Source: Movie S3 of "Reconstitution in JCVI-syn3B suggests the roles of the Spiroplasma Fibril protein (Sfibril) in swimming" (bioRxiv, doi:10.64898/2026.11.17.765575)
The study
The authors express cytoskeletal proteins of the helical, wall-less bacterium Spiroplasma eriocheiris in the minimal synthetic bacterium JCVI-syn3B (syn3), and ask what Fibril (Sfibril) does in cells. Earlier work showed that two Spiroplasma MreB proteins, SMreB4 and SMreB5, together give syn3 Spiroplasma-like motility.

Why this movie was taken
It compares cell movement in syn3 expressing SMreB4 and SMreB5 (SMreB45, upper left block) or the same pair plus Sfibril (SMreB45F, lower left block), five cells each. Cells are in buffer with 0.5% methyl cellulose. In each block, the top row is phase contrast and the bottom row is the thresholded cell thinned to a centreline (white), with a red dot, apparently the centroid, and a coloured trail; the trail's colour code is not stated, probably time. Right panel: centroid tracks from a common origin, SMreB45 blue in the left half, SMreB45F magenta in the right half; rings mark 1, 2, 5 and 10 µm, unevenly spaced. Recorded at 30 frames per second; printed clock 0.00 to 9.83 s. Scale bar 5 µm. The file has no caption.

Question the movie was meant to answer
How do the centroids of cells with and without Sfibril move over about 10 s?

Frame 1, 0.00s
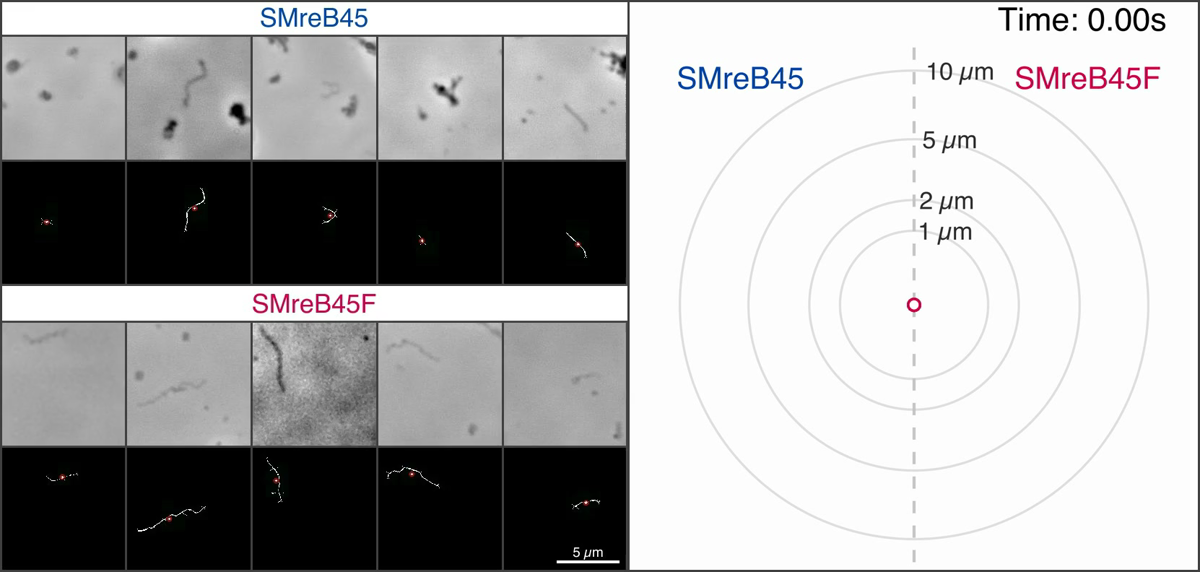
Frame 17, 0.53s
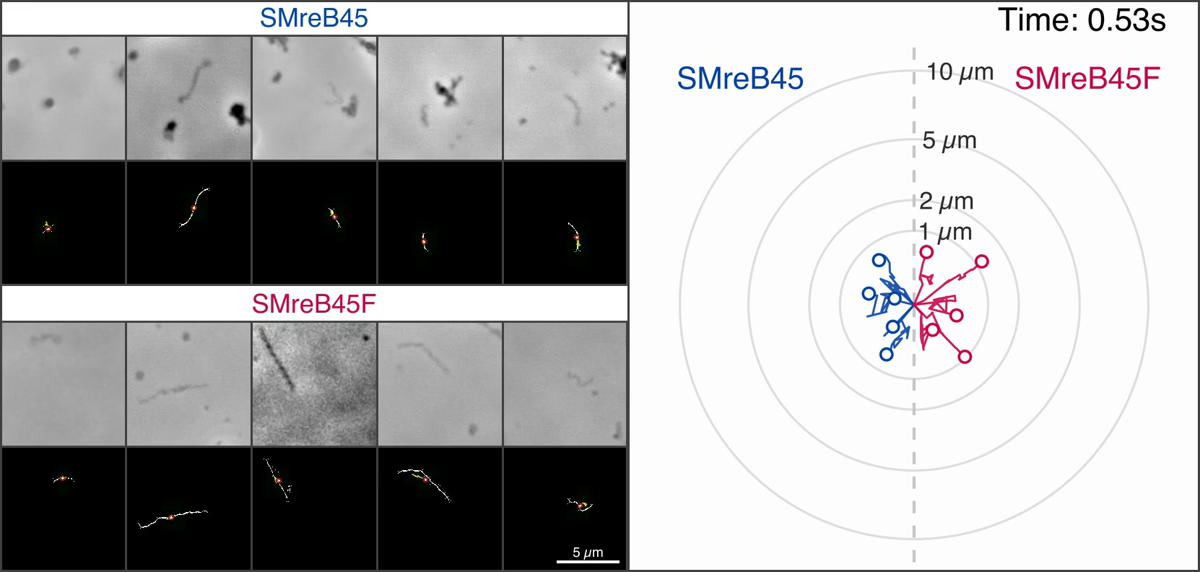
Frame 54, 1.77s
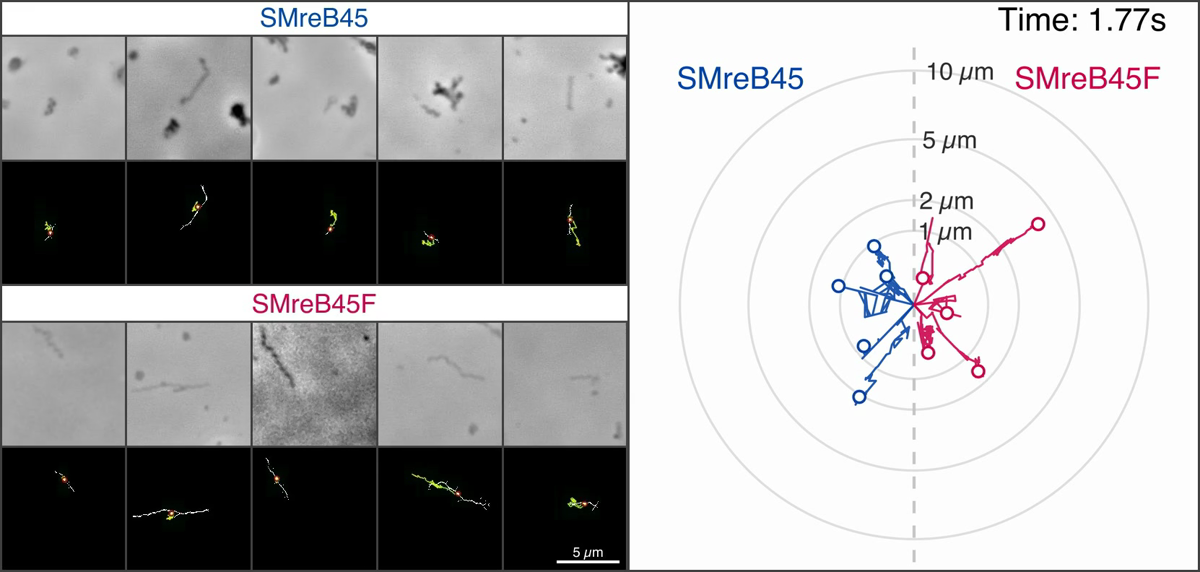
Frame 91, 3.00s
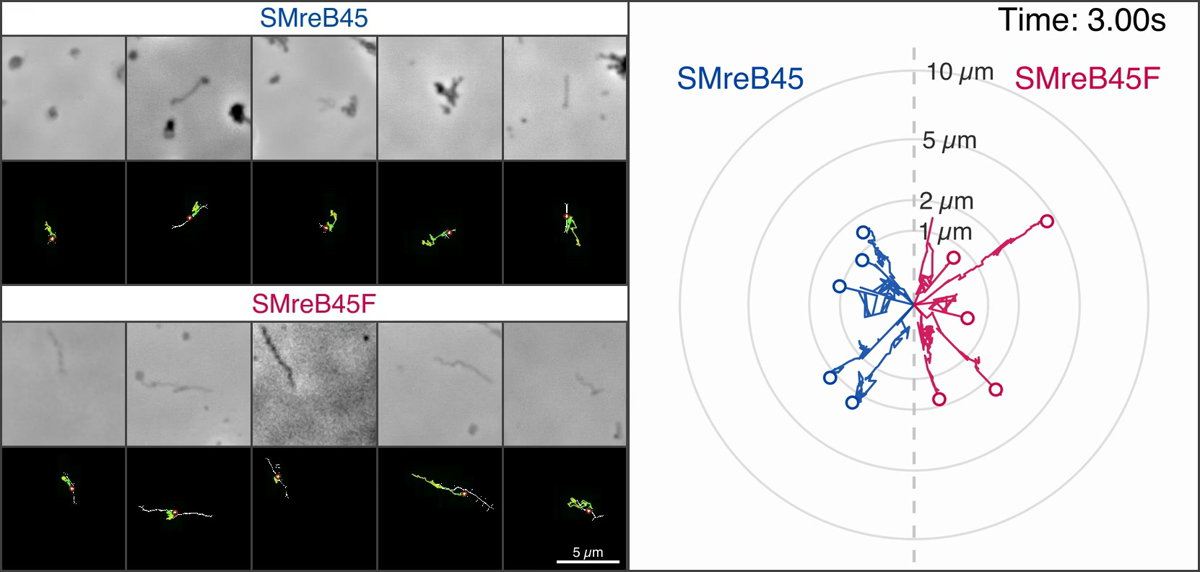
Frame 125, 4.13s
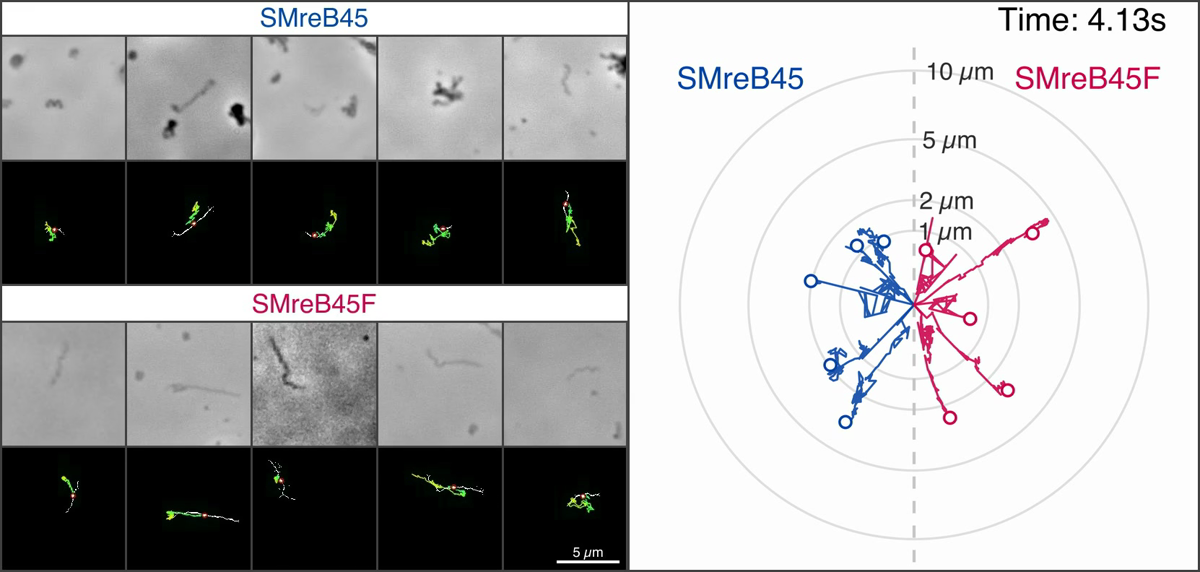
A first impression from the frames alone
The unmatched 6.5 µm Fibril track sits in the plot slot that belongs to the longest Fibril cell. Seen: going round the plot, the other tracks follow panel order. Fibril tracks ending near 8.3, 5.4, 4.5 and 2.1 µm fit panels 1, 3, 4 and 5, and the SMreB45 tracks fit panels 1 to 5. The remaining slot, for Fibril panel 2, holds the 6.5 µm track. The cell shown there only slides out about 2 to 3 µm and returns to about 1 µm. Inference: the displayed cell and the plotted track probably come from different recordings, objects or time windows. This affects the strain comparison, because the plot shows four long Fibril tracks and the images support three.

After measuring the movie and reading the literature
One plotted swim track has no matching cell
In the movie comparing swimming bacteria with and without the Fibril protein, nine of ten plotted paths can be recovered from the cells shown, but the path in the second Fibril slot, ending 6.4 µm from the start, does not follow the cell shown there, which ends 1.1 µm from its start.

Not tested first: without the raw video and track files, the origin of the mismatch cannot be established. What follows is what the movie shows.

Movie S3 asks whether the Spiroplasma Fibril protein helps a minimal cell carrying MreB4 and MreB5 to travel in 10 s. Five cells per strain are shown beside a plot of their paths, so every path should be recoverable from its cell. The first reader suspected that one Fibril path was not.

It is not. I tracked the red dot in each panel and searched for a plotted marker at the predicted distance, allowing for the plot's square-root axis. For nine of ten cells a marker is there in 84-99% of frames, above time-shifted predictions in each case. For Fibril cell 2 it is there in 8%, which is chance. That long cell slides 3.2 µm out and returns to 1.1 µm; the path in its slot pauses near 2.5 µm and then runs out to 6.35 µm.

Simple excuses fail. Three of three specks beside the cell stay put and a phase-contrast segmentation follows the dot. Rescaling, a pole, reversed time and overlapping windows do not rescue it. A separate window of the same recording cannot be excluded.

The check also exposed a display fault. Two of five Fibril panels, 1 and 3, match their paths only after enlargement by 1.45 and 1.48, and their thinned images are smaller than their phase images by 1.35-1.40 and 1.50. The printed bar cannot serve both rows there. Which row is right is not shown, and for panel 1 the two factors do not quite agree.

Fig. 4A, said to show this movie, has by eye a 6 µm track with a similar pause, and none of its five Fibril tracks resembles the displayed cell. So the picture strip is probably the exchanged item (inference). The passages read do not mention it.

For biology this is modest. Putting the displayed cell in place of the path lowers the mean final distance of five Fibril cells from 4.92 to 3.98 µm, against 2.47 µm without Fibril; neither difference is significant with five cells. The published claim rests on 22-28 cells per strain, untouched by this test. The nearest paper opened, PMC9710875, uses the same kind of assay but does not bear on it. This is most likely an assembly slip that merits a correction, and not a finding about swimming.

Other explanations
1. Stage drift or moving crop: not in this crop; 3 of 3 specks within 0.3 px net. Drift removed before display would remain possible only in principle.
2. Scale error as in Fibril panels 1 and 3: panel 2 fails at both 1.0 and 1.45, and no scale turns out-and-back into steadily outward. Under 1%.
3. A pole tracked instead of the centroid: correlations 0.50 and 0.10. About 1%.
4. Time-reversed track: 0.29. About 1%.
5. Same recording, overlapping window: lags of +-200 frames in 10-frame steps with free origin and scale reach at most 0.38; true matches reach 0.97-0.99 at lag 0 and wrong lags of controls 0.2-0.45. Coarse lag steps leave about 2%.
6. Same recording, non-overlapping window: cannot be run. About 10%, counted within the main explanation.
7. Short stationary fragment pulling the centroid: phase segmentation agrees with the dot. Under 1%.
8. Slot 2 belongs to another displayed cell: raw correlation with Fibril panel 1 is 0.94, but detrended 0.25, and that panel owns slot 1.

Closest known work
Nearest opened: PMC9710875 (passages), SMreB4-SMreB5 swimming in syn3B with 10-s pole traces of ten cells. Same kind of assay; it does not concern this movie. PMC9663586 (passages): MreB and fibril in Mycoplasma give kinking without efficient motility; same question only. PMC13310577 (passages): MreB imaging in syn3B; no bearing.
Not opened, search result only: PMC13310574, PMC9582952, PMC6244147. Three searches gave no report of the mismatch. What is left as new is a bookkeeping error in one movie, not biology.

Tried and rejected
Against or weak: in the first tracker SMreB45 panels 1-3 matched poorly over frames 100-296 (detrended 0.43, 0.44, 0.57) and panel 2 stayed poor to frame 261 (residual 0.18-0.25 µm). Crossing markers explain this: the swap-proof test gives 0.96-0.97. Fibril 3 is the weakest of the nine at 0.84, and Fibril 4 has a high chance level (0.39) because it sits still.
Scale evidence is uneven: centroid regression gave phase/panel scales 1.35, 0.84 and 1.16 for Fibril 1, 2 and 4 and failed for 3 (static mask); the overlay gave 1.35-1.40, 1.00, 1.00 and 1.50. Panel 5 overlay failed.
The lag fit for panel 2 reached 0.38 at lag -200, its largest tested value.
An earlier overlay search locked on dark blobs and stopped before the Fibril row; one script ran out of memory. Plot angles were not used as data because they are compressed into sectors.

